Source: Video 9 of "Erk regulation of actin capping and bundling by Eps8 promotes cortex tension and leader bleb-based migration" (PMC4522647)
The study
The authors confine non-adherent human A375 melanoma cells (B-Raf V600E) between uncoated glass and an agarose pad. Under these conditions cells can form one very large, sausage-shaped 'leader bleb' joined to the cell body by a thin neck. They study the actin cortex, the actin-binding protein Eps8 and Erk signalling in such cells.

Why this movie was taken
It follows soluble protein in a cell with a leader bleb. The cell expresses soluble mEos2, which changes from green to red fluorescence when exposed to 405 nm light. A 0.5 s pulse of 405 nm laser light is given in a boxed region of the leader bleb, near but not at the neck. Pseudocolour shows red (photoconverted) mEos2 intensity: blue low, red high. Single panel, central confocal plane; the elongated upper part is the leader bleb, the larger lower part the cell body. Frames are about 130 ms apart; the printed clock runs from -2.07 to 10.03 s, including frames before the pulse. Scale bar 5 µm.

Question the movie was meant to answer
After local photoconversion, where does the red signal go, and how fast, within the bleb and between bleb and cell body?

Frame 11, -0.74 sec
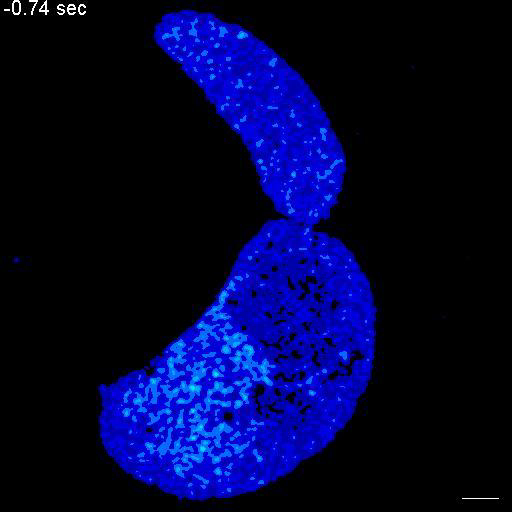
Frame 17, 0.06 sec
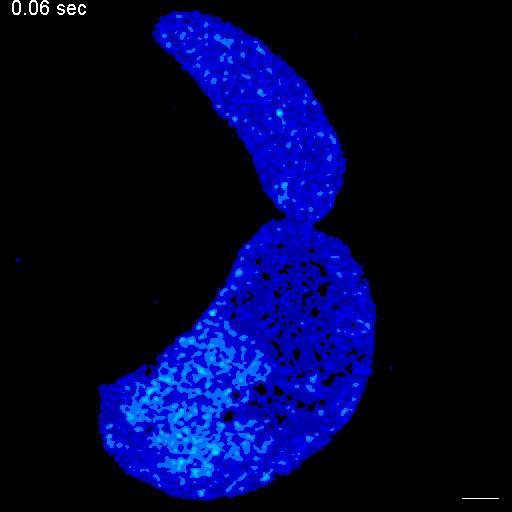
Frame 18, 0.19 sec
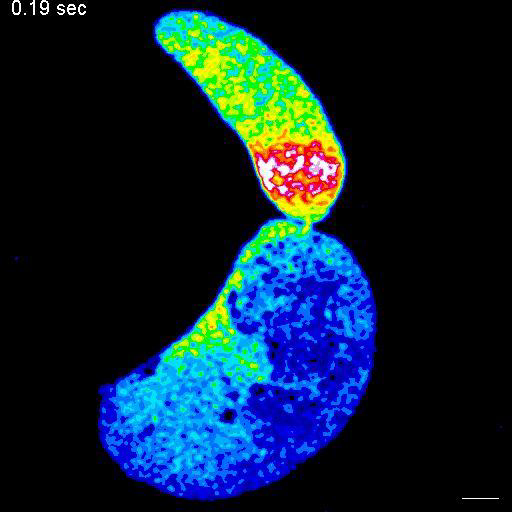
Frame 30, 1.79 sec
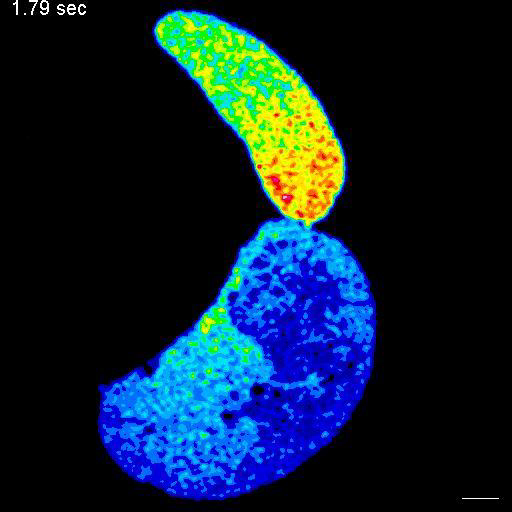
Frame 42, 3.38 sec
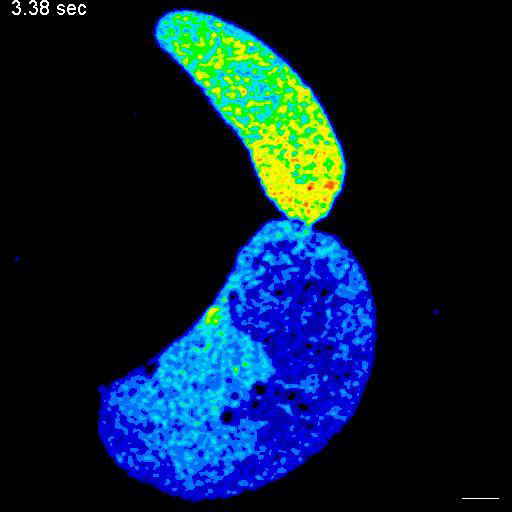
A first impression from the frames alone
Signal in the concave strip fades first next to the neck, leaving a remnant about 20 µm away that resembles a packet moving off. Frames show the strip continuous from the neck at frame 18. By frames 19-24 it is weaker beside the neck, while its far end stays bright. By frames 30-42 the excess is mainly a small remnant at the junction with the brighter region. If the neck were feeding the strip steadily, the neck end should fade last. Stray 405 nm conversion plus sideways diffusion from a thin strip is the simplest explanation. A brief cytosol jet during the pulse, which the clock appears to omit, would also leave a detached packet. The notes reject sustained flow, but they do not test a short transient by tracking the strip's peak position. The bleb's unchanged outline argues against a large jet but not a small one.

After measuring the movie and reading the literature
Apparent departing packet is mostly a colour-scale effect
In the one cell filmed, a bright spot that seems to break away from the bleb neck and drift into the cell body is mostly the brightest-starting part of a strip that fades in place; once pre-pulse brightness is subtracted, no fast-moving packet is found.

The question, in one cell and one pulse, was whether red protein in the strip between nucleus and concave membrane vanishes first beside the bleb neck, leaving a packet that moves into the body.

The tests that would settle the cause cannot be run: there is no green channel, no image during the pulse, no outside-cell or fixed-cell pulse, and no second cell. One measurement also went against my reading. At frames 21-24 the neck part keeps 0.08 ± 0.04 less of its excess than the mid-strip, a 2-SE difference that shrinks to 0.04 ± 0.03 by frames 30-42. The far end loses early too, so this looks more like emptying from both ends than a packet leaving the neck (inference).

By eye, the strip is continuous at frame 18 and a spot stands out at its far junction by frames 30-42; Fig 8H shows the same at 2 s. But the colours show total signal, and before the pulse the junction was already brighter (2.4-2.5 levels against 1.6). With that baseline removed, all eight segments keep 0.57-0.67 of their excess at frames 31-42, the neck has the slowest whole-trace decay (7.8 s against 6.6 s at the junction), and the centroid does not shift (0.02 ± 0.03 µm/s). A uniform fade without motion reproduces the late remnant: 39% of junction pixels green or hotter against 42% observed, and 5% against 6% at the neck. It fits frames 21-24 less well. Implanted packets at 3-4 µm/s with 30-60% amplitude are detected; slow, weak ones are not.

Why the strip is red at once is inferred. At matched distance from the 405 nm box, the closed distal bleb and the cytoplasm beyond the neck carry similar excess (4.55, 4.21 and 4.50 at 12-15 µm), and bleb area is unchanged across the pulse. Conversion outside the box is the simplest account. Against it, the concave rim is far redder than the convex rim, and in bright cytoplasm distance along the cytoplasm from the neck fits slightly better than distance from the box (0.776 against 0.757). A small jet that ended early is unlikely but not excluded. Bleaching and export cannot be separated.

The paper's passages discuss neither the strip nor off-target conversion. PyFRAP warns that diffusion during the pulse and imaging delay distort the first frame, and a spine protocol lists conversion outside the region as a fault. What remains is a caution about reading this movie, not a new biological finding.

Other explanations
1. Brief cytosol jet during the pulse, over before frame 18 (about 0.08). For: no visible room in the clock for the 0.5 s pulse; concave-side bias; path model slightly better in bright cytoplasm. Against: the closed bleb tip is equally red at equal distance; bleb area 311.5 µm² at frames 13-17 and 313.1 µm² at 18-22. Untestable directly: no images during the pulse.
2. Packet still moving in frames 18-47 (about 0.03). For: the early neck deficit of 0.08 ± 0.04, with most retention at 13-16 µm. Against: centroid slope 0.02 ± 0.03 µm/s, the deficit shrinks to 0.04 ± 0.03 or less by frames 30-42, and the far end does not gain. Slow, weak packets cannot be excluded.
3. Feed from the neck during the movie as a minor contributor (about 0.15). For: slowest whole-trace decay and highest excess-to-baseline ratio at the neck; convex rim 10-14 µm from the neck rises 1.10 to 1.51. Against it as main source: the strip is fullest at the first frame. The body's total excess falls faster than the bleb's (ratio 0.60 to 0.43), and whole-cell excess falls about 62%, so bleaching and export cannot be separated.
4. Codec or saturation making the strip (below 0.03). White clipping is confined to the boxed zone.

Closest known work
Nearest on mechanism, opened: PMC5910415 (PyFRAP): molecules diffusing during the bleach, and a delay before imaging, create inhomogeneities inside and outside the target region; it normalises by a pre-bleach image. Same caution as here; it does not treat blebs or colour-scale remnants.
PMC4585026 (passages opened): Dendra2 in spines with a thin neck; lists 'Photoconversion outside the ROI' as a fault (calibration) and uses a 30 ms pulse against 0.5 s here.
PMC2838829 (passages opened): widefield mEos2/Dendra2 conversion with no conversion outside the target; a contrast.
PMC4522647 (source, passages and figures opened): same cell, read as a neck diffusion barrier.
PMC8253594 (abstract only): cortical actin flow in leader blebs, not cytosol.
Five searches found no report of a cytosol packet leaving a leader-bleb neck. Left as new: only a caution about reading this one movie.

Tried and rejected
Four band or statistic choices on the whole trace put the slowest decay at the neck, but the early window (frames 21-24) puts retention lower there than at 13-19 µm by 1.1-2.2 SE across two bands and three gammas; both are reported. Peak tracking was uninformative. The geodesic model lost over the whole body and slightly won in bright cytoplasm. Bleb area was flat to about 0.5% across the pulse. Limits: one cell; 16-level compressed pseudocolour decoded approximately (median colour residual about 15 of 255); arbitrary intensity units; errors treat frames as independent.

